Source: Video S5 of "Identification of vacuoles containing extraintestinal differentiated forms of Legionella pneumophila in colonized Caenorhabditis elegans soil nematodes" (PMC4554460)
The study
The authors feed C. elegans soil nematodes live L. pneumophila for several days and use live imaging and electron microscopy to ask where the bacteria are in the animal and what form they take.

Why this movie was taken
To test the identity of bacteria-like particles seen by DIC. A live, levamisole-anaesthetised glo-3(kx94) nematode, a strain with reduced gut autofluorescence, was fed Lp02 PmagA::gfp. This strain carries gfpmut3 in the chromosome in place of magA, whose promoter is upregulated late in the bacterium's intracellular cycle. Green is GFP; some residual autofluorescence is possible. Single panel, epifluorescence; the matching DIC and merge are separate files. The video caption says 8 days of feeding, the related figure 6 days. The region is described as gonadal tissue; no structures are labelled in the frames. Scale bar 2 µm. Frame interval not stated.

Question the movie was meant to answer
Where is green signal found in this region, how is it arranged, and does it change or move over time?

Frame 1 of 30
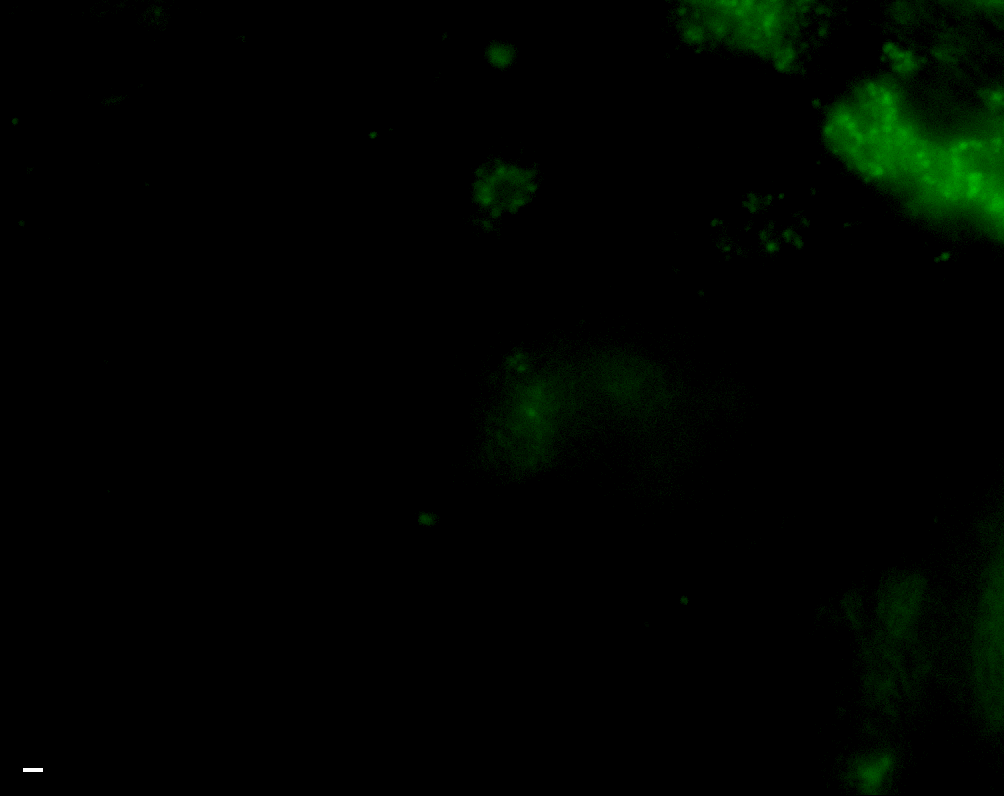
An adult *C. elegans* swallows bacteria through its pharynx, which grinds most of them before they reach the intestine. The gonad lies beside the gut in the body cavity, separated from it by the intestinal epithelium, basement membranes and the gonad's own sheath cells. *Legionella* found in gonadal tissue would therefore have had to cross the gut wall or enter by another route. In amoebae, *Legionella* replicates in a vacuole and then differentiates into resilient, transmissible forms. MagA is low in stationary-phase transmissive cells and very high in mature intracellular forms (PMC4273665), so GFP here should report bacteria that have reached, or are nearing, this stage, rather than *Legionella* in general.

At the start, signal is concentrated in a few places. A bright, granular band, about 8–10 µm wide, curves around a dim area that the matching DIC movie shows as a smooth disc about 9 µm across. That looks like granule-filled cytoplasm around a large nucleus, probably of a gut cell or oocyte. Adults of this *glo-3* allele still keep a few autofluorescent gut granules (PMC6268011). Away from the band, discrete particles of roughly 0.5–1 µm form a loose cluster about 10 µm across, and a tighter group rings a dimmer centre. In DIC that centre is one smooth, round body just under 3 µm across, so the particles pack around a droplet or small vacuole rather than filling one. Three isolated signals, including a two-part particle beside the band, lie in clear, round vacuoles about 3–5 µm wide. Their size fits short *Legionella* cells, but also host granules. One frame cannot show movement, and neither channel shows which cell owns the vacuoles.

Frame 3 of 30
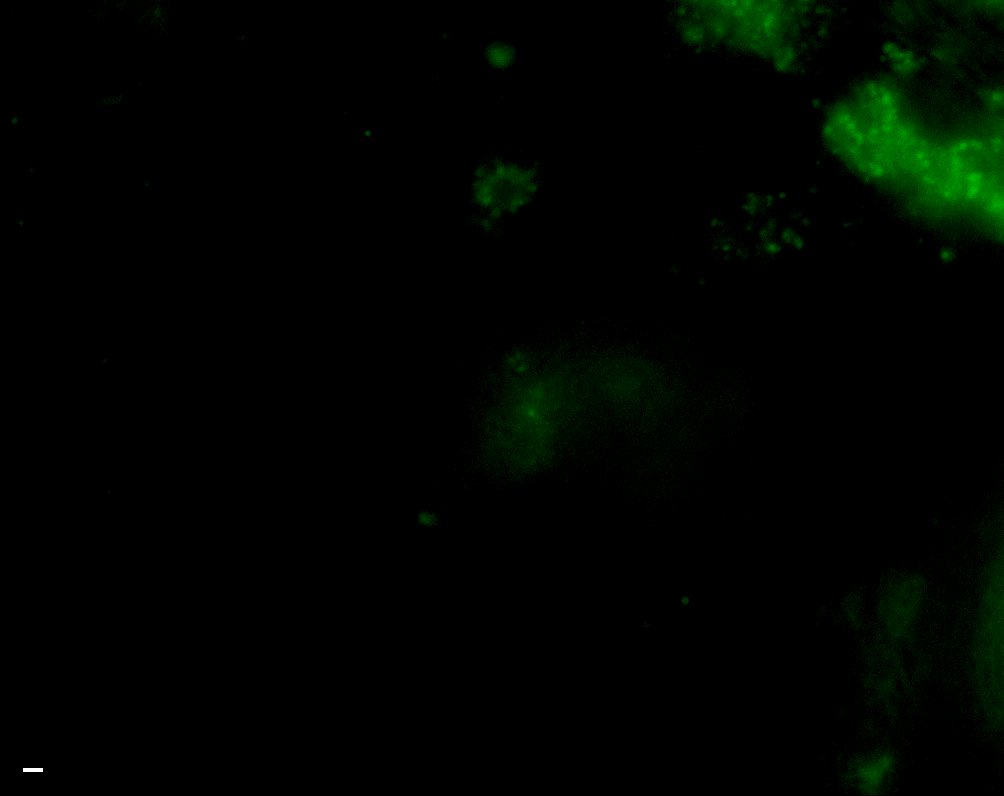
The mobile particles move inside fluid-filled vacuoles, while the packed material stays held in place. The band and ring-like group keep their positions, so the anaesthetised worm is not dragging the region along. The faint particle beyond the loose cluster shifts about 1.4 µm and then nearly stops. The speck far on the other side moves about 0.5 µm, mostly in the second step. Beside the band, the two-part particle becomes a single rounded spot, as a short rod or joined pair would if it tipped toward the viewer, although defocus could look the same. The matching DIC movie places each of these in its own vacuole. A second, fainter body shares the speck's vacuole at first and is gone by the third frame, while another appears in the two-part particle's vacuole. DIC shows several more moving bodies there without visible signal, so GFP marks only part of each vacuole's contents.

These short, unsustained steps fit Brownian motion in fluid. Late-stage *Legionella* can be flagellated, but nothing here requires swimming, and free host granules would also jiggle. The loose cluster keeps its layout but gains about half again in visible signal, against about 5% for the band. More particles rising into view, by movement or focus, would explain this as well as magA induction would.

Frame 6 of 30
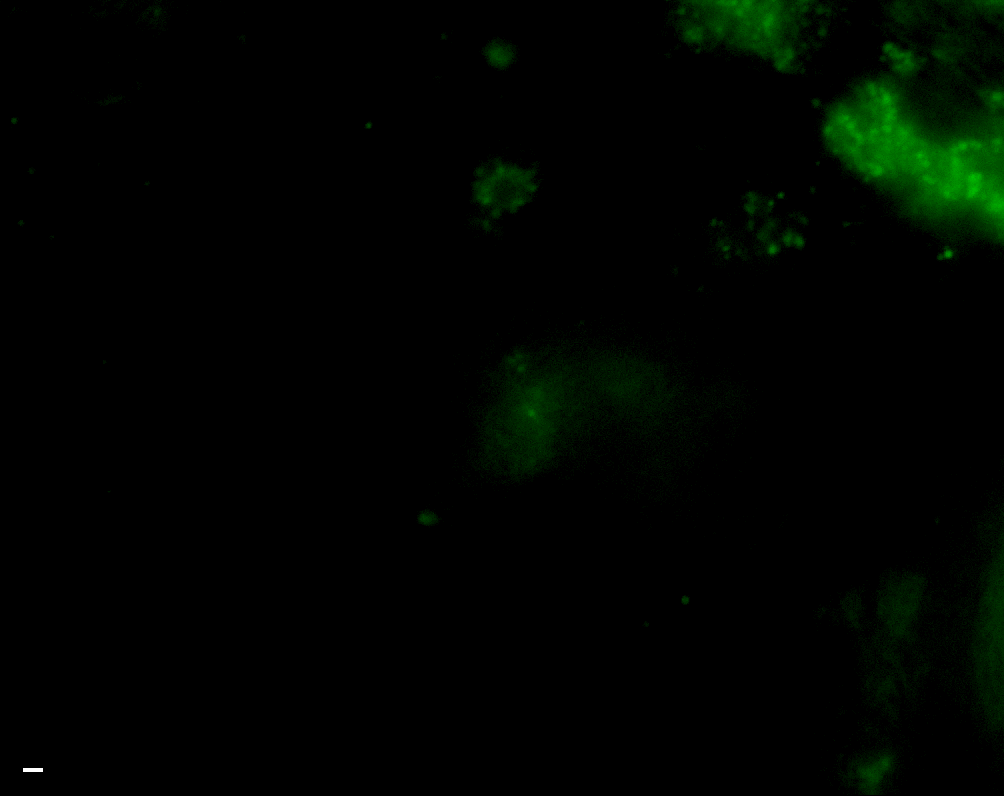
The vacuole particles keep jostling without travelling far, which strengthens the case for thermal motion over swimming. The faint particle beyond the loose cluster moves about 1.2 µm one way, reverses by roughly 1.6 µm, then turns again, ending within 1 µm of its start, so its earlier near-stop was only a pause. The speck far on the other side pauses, shifts about 0.6 µm, then turns through roughly a right angle for another half micrometre.

Beside the band, the rounded particle first sharpens, then shows two unequal parts again. This return weakens any idea that two particles had fused. The order fits a joined pair or short rod turning in vacuole fluid, or drifting through focus; nothing suggests division, since the two-part form was present at the start. Its brightening comes as it narrows, so sharper focus explains it better than magA induction.

The band and ring-like group hold their arrangement. The loose cluster is less fixed: its visible signal rises by more than 40% over these frames, haze fills in between its particles, and one near its edge shifts about half a micrometre. Its larger particles broaden rather than sharpen, so simple refocusing of the same bodies is not enough. More material is probably moving into view from another depth.

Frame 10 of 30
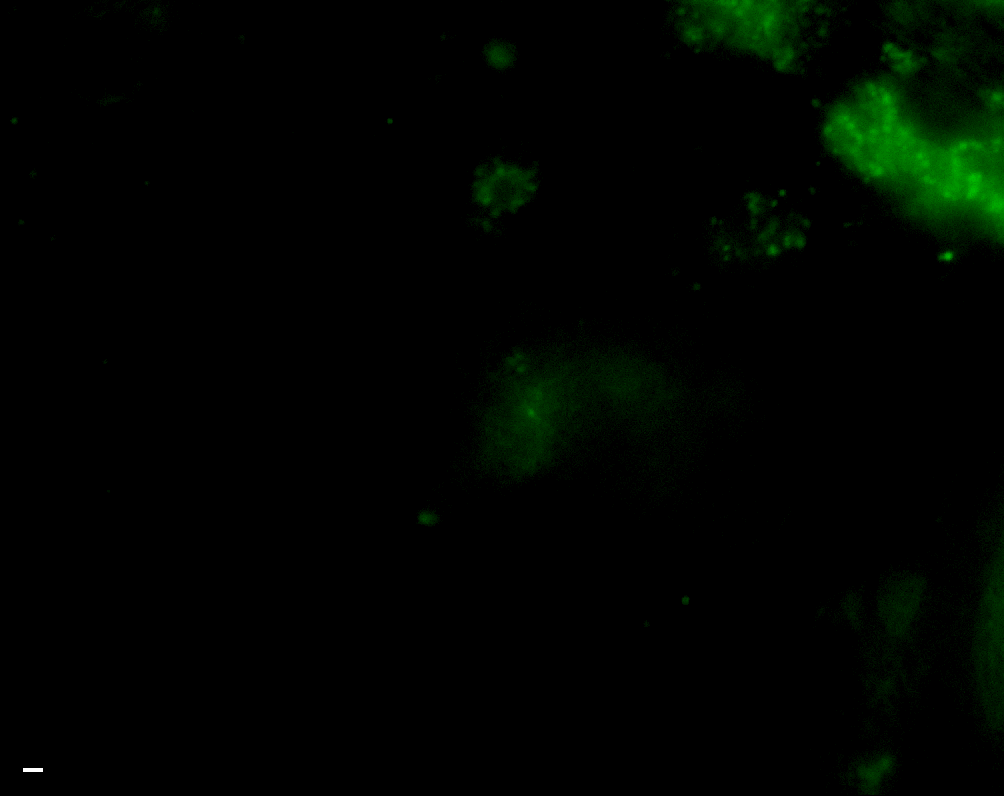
The speck now crosses about half of its vacuole rather than only jostling. It covers about 2.2 µm in four unequal steps: the first three run in roughly the same direction and the last turns sharply aside. The tissue around it does not shift, so this is movement within the fluid. A short run like this can arise by chance in Brownian motion, and sustained flagellar swimming is not needed to explain it, but without a frame interval its speed cannot be judged.

The faint particle beyond the loose cluster stays within about 1 µm and becomes rounder and sharper, probably by tipping or drifting into focus. Beside the band, the two-part particle rounds up, then lengthens again, as a rod or pair turning in fluid would. A second, fainter body shows briefly about 2.5 µm away, on the other side of the same vacuole.

The band and ring-like group keep their arrangement. The loose cluster stays in place but gains nearly another quarter in visible signal, mostly as haze and broader particles, while the band rises only about 3%. The diffuse patches farthest below the band fade by about a fifth. Signal rising in one place and falling in another argues against a general change in magA promoter activity.

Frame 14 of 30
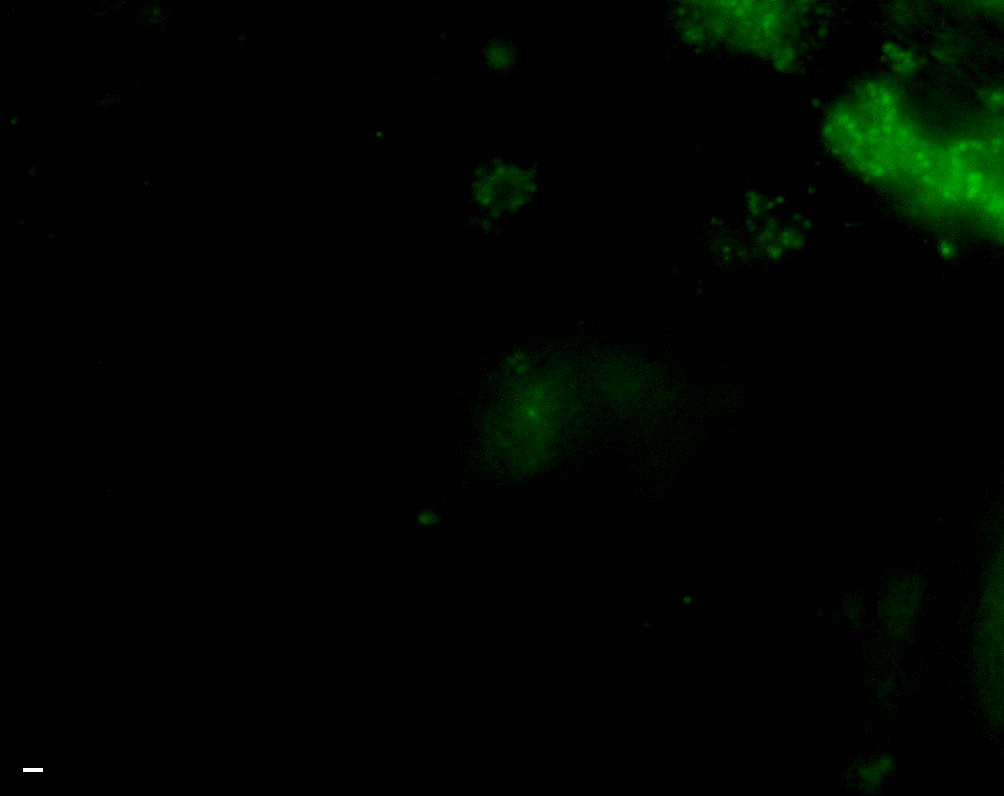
The speck now behaves like a particle diffusing inside a closed space. It moves about 1 µm, nearly stops, jumps roughly 1.3 µm back the other way, then retraces about half a micrometre. The jump brings it within about 0.2 µm of where it stood at the start of the movie. Its earlier run therefore led nowhere, which fits chance Brownian steps turned back by the vacuole wall, with no need for flow or a flagellum.

Beside the band, the two-part particle resolves into two unequal lobes, merges into one compact spot, then shifts about 0.4 µm toward the band as it softens. A rod or joined pair would turn and drift in depth this way; separation of daughter cells is not seen. The faint particle beyond the loose cluster dims, then reappears as two spots about 0.9 µm apart, either one elongated body or two bodies sharing the vacuole.

The band and ring-like group keep their arrangement. Inside the loose cluster, two neighbouring particles blur into one broad patch and a new spot brightens at the edge, so its contents are changing within a stable outline. The ring-like group loses about a tenth of its visible signal and the patches farthest below the band about a quarter, so dimming is now spreading through some structures and not others.

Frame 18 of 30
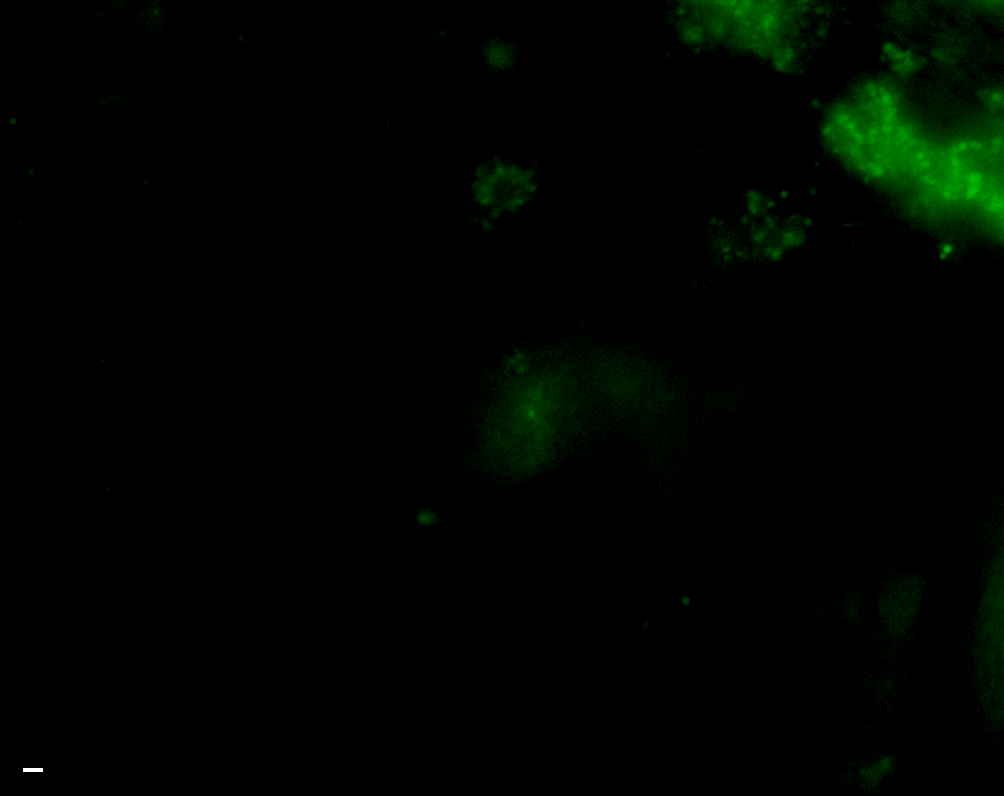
The particle beside the band makes its largest move so far and comes back. The soft spot sharpens and jumps about 1 µm toward the band in a single step, then slides about 0.8 µm back while it lengthens and resolves into two unequal lobes. Such a quick return fits a loosely held or enclosed pair turning in its vacuole, not a new division.

The other mobile particles now mainly wander in depth. The speck dims, recovers, then drifts roughly 1 µm and almost disappears. In the vacuole beyond the loose cluster, signal steps about 1 µm, pauses, returns and fades; two spots show at once in some frames, so this vacuole probably holds at least two GFP-positive bodies. Diffusion out of the focal plane explains the fading better than loss of GFP, because GFP is stable and the speck had already recovered once.

One particle at the loose cluster's edge jumps about 0.9 µm away from its neighbour and settles partly back, so that cluster is not rigidly bound throughout. The cluster's overall signal has levelled off. The band is unchanged, while the ring-like group dims by about another tenth and the patches farthest below the band by nearly a third, both keeping their shape. Fading in place suggests bleaching of part of the signal, and there is no sign of magA induction.

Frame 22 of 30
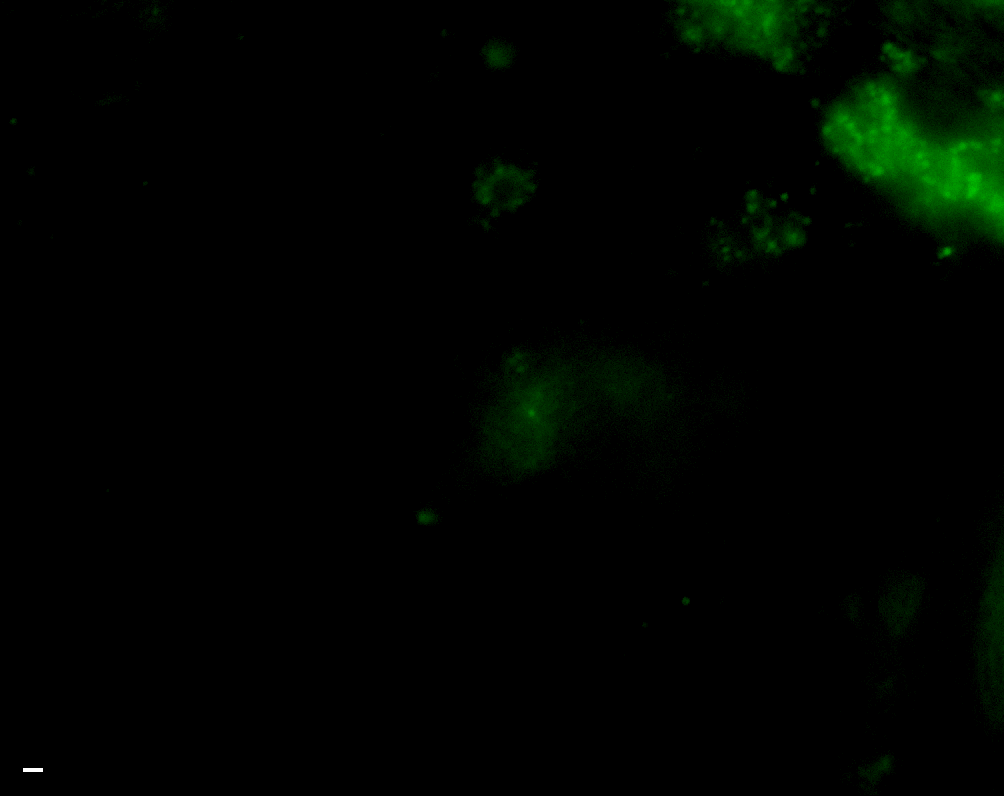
The mobile GFP-positive particles keep slipping into and out of the focal plane, which supports depth diffusion over loss of GFP. The speck stays almost invisible, then reappears briefly as a short, faint streak within about 1 µm of where it faded, and dims again. The faint particle beyond the loose cluster likewise sharpens, fades and returns about 1 µm away. A bacterium losing GFP would not regain it so quickly, and neither particle makes a sustained run that would suggest swimming.

Beside the band, the two-lobed particle softens into an elongated shape about 2 µm long that reaches toward the band, separates into two lobes again in the next frame, then settles into a lengthened shape at a new angle. This quick, reversible change fits a pair or rod tumbling in its vacuole, or two neighbouring bodies moving past each other, whether bacterial or host.

The band is unchanged. The loose cluster keeps its outline and total signal, but bright spots within it continue to shift. The ring-like group loses about an eighth of its visible signal and the patches farthest below the band about a third, without changing shape. Most GFP-positive material remains confined, with no visible growth, release or magA induction.

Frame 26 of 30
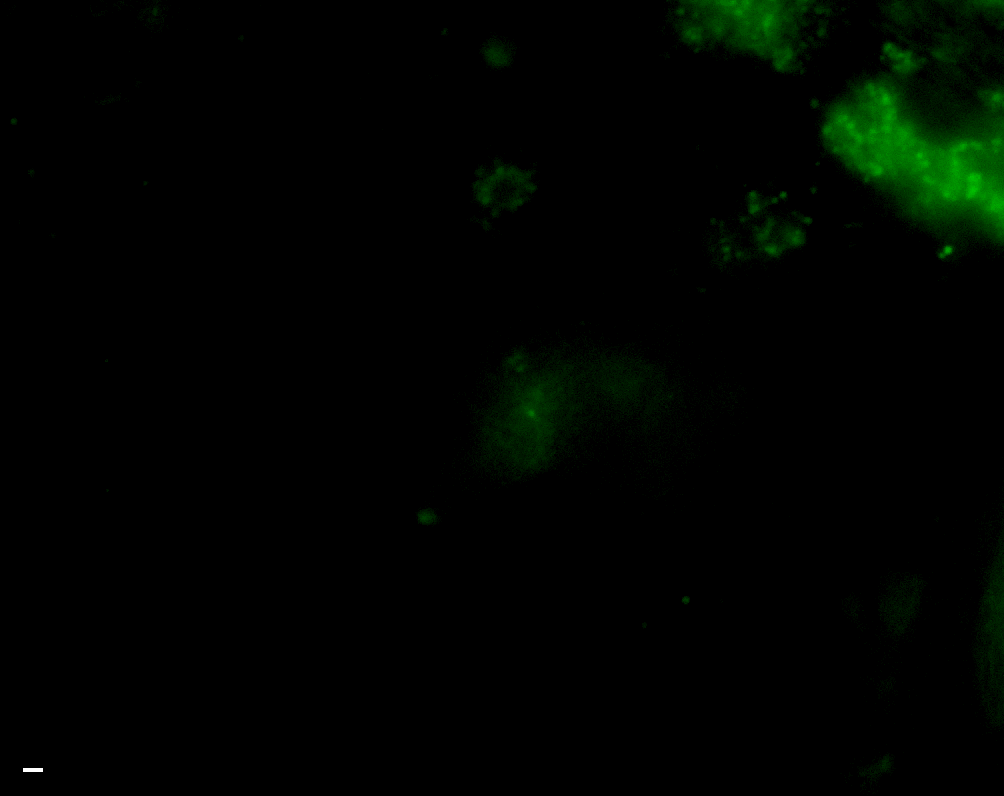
The two-lobed particle beside the band keeps to a small range near one side of its vacuole. It slides about 0.6 µm while its lobes blend into a rod-like outline, then swings back almost exactly to where it began and shows two distinct lobes again, turned to a steeper angle. The vacuole seen in DIC is about 5 µm across, so its wall alone need not set this range. Weak attachment to the wall, or crowding by the unlabelled bodies that share the vacuole, could also hold it there. The outline fits a short *Legionella* rod or joined pair, but two host granules could look the same, and the lobes do not separate as dividing cells would.

The faint particle beyond the loose cluster dims, returns and reappears under 1 µm from its earlier position, consistent with continued diffusion through focus. The speck does not return, so it has either stayed out of focus or bleached.

The band is essentially unchanged and the loose cluster nearly so. The ring-like group, however, loses about 15% of its visible signal, and the patches farthest below the band more than a third. Their outlines stay put as they dim, which fits bleaching better than movement. No growth, release or magA induction is visible.

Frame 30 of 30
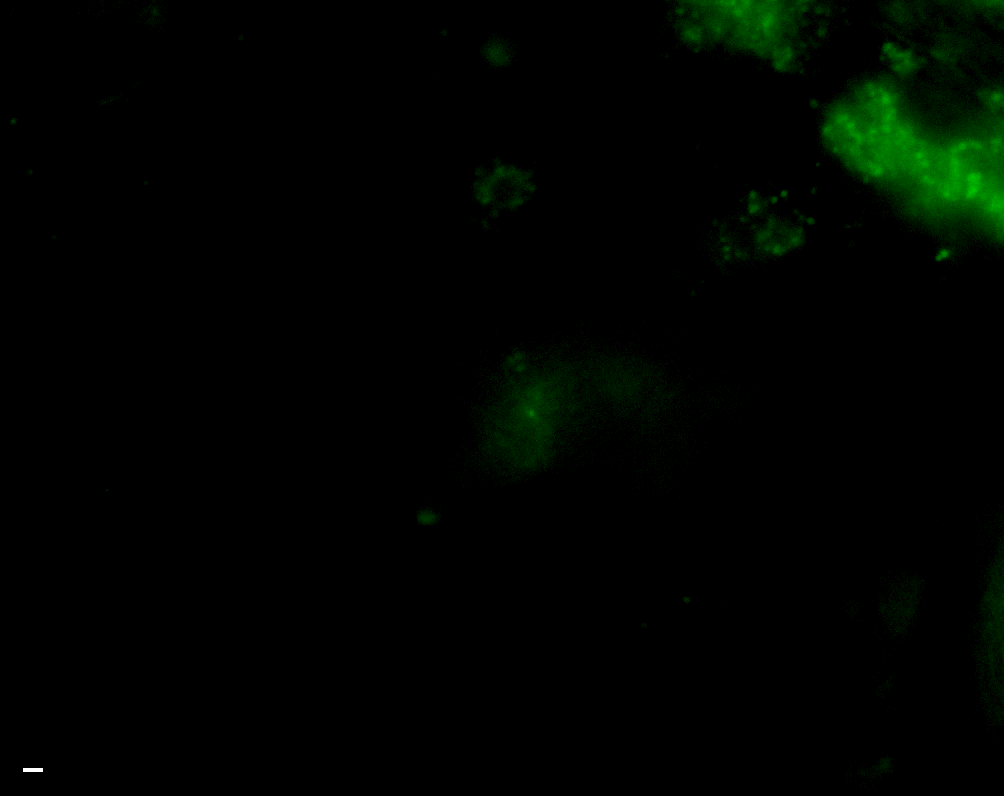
The GFP-positive material ends the movie in the same places, with a few particles still moving thermally inside vacuoles, but not at the same brightness. The two-lobed particle beside the band keeps its lobes apart at first, then draws into a more continuous rod-like outline while swinging about 0.8 µm. A fainter third body shows beside it for one frame, so the vacuole holds more than one GFP-positive body, and the changing outline need not be division. The faint particle beyond the loose cluster almost disappears, returns about 1 µm away and lingers there, as expected for diffusion through focus. The speck remains absent.

The band holds its signal to the end. The ring-like group loses a further 15%, ending roughly 40% below its start, and its centre and rim lose similar amounts of light. The lowest patch is almost gone. The loose cluster remains nearly three times its starting signal, with its particles rearranged. These opposite trends do not fit one change in promoter activity. Because GFPmut3 is stable, steady signal could reflect earlier magA activity and does not show that the promoter is still active; a short recording could also miss slow induction or growth. Particle size, confinement in vacuoles and unsteered motion fit late-stage *Legionella*, but this channel alone cannot exclude autofluorescent host granules or establish that the vacuoles lie inside gonadal cells.

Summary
*C. elegans* normally keeps swallowed bacteria inside its gut, so *Legionella* near gonadal tissue would have had to cross the gut wall or enter another way. The magA promoter rises late in *Legionella*'s intracellular cycle, so GFP should mark late-stage bacteria. Adults of this *glo-3* allele keep a few autofluorescent gut granules (PMC6268011), which may add to it.

The frame interval is unknown, so frame numbers are the only times. The bright granular band and the ring-like group stay in place from frames 1 to 30. Three isolated signals move within round vacuoles visible in the matching DIC movie. A speck travels about 2.2 µm by frame 10, is back near its start by frame 13, nearly vanishes by frame 18 and is absent after a last flicker at frames 20–22. The faint particle beyond the loose cluster wanders within about 2 µm. The two-lobed particle beside the band stays within 0.7 × 1.7 µm while it turns. The distance each covers stops growing with time, as expected for thermal motion in a small space.

The loose cluster keeps its footprint, but its visible signal triples by frames 14–18 and its particles rearrange. The ring-like group and a rounded body near it dim after about frame 6, and the patches farthest below the band fade from the start. No division, release or clear promoter induction is seen.

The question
Signal lies in a dense granular band, a loose cluster about 10 µm across, a group about 6–7 µm across that rings a smooth body just under 3 µm wide, scattered particles of about 0.5–1 µm, and diffuse patches (frame 1). At least three signals sit inside vacuoles 3–5 µm wide, with other moving bodies that show no GFP. Most structures stay in place. The vacuole particles jostle, turn and change depth throughout, and the loose cluster rearranges internally (compare frames 1, 14 and 30). Directed swimming is not shown. Without labelled anatomy or a matched uninfected control, the movie cannot establish that the particles are *Legionella*, or that the vacuoles lie in gonadal cells.

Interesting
1. The loose cluster changes inside a stable outline, and no single round vacuole encloses it in DIC. The DIC texture there also changes much more than around the ring-like group, so its contents probably move and are not only drifting out of focus. Confidence is high for the change and moderate for real movement. Timed z-stacks with membrane and *Legionella* labels would test it.

2. The ring-like group's centre looks clearer by frame 30 because centre and rim lose about the same amount of light, so a shared haze is fading rather than the centre emptying. Bacteria or host granules probably pack around a droplet or small vacuole. Confidence is high for the arrangement and low for its identity. A lipid dye, a vacuole-membrane marker and correlative electron microscopy would distinguish these.

3. The patches farthest below the band fade while keeping their edges, and the band stays bright. Bleaching of a less stable, probably autofluorescent material fits this better than defocus. Confidence is high for the fading and moderate for bleaching. Spectral imaging and bleaching curves, with *glo-3* worms fed non-GFP *Legionella* as controls, would separate the sources.

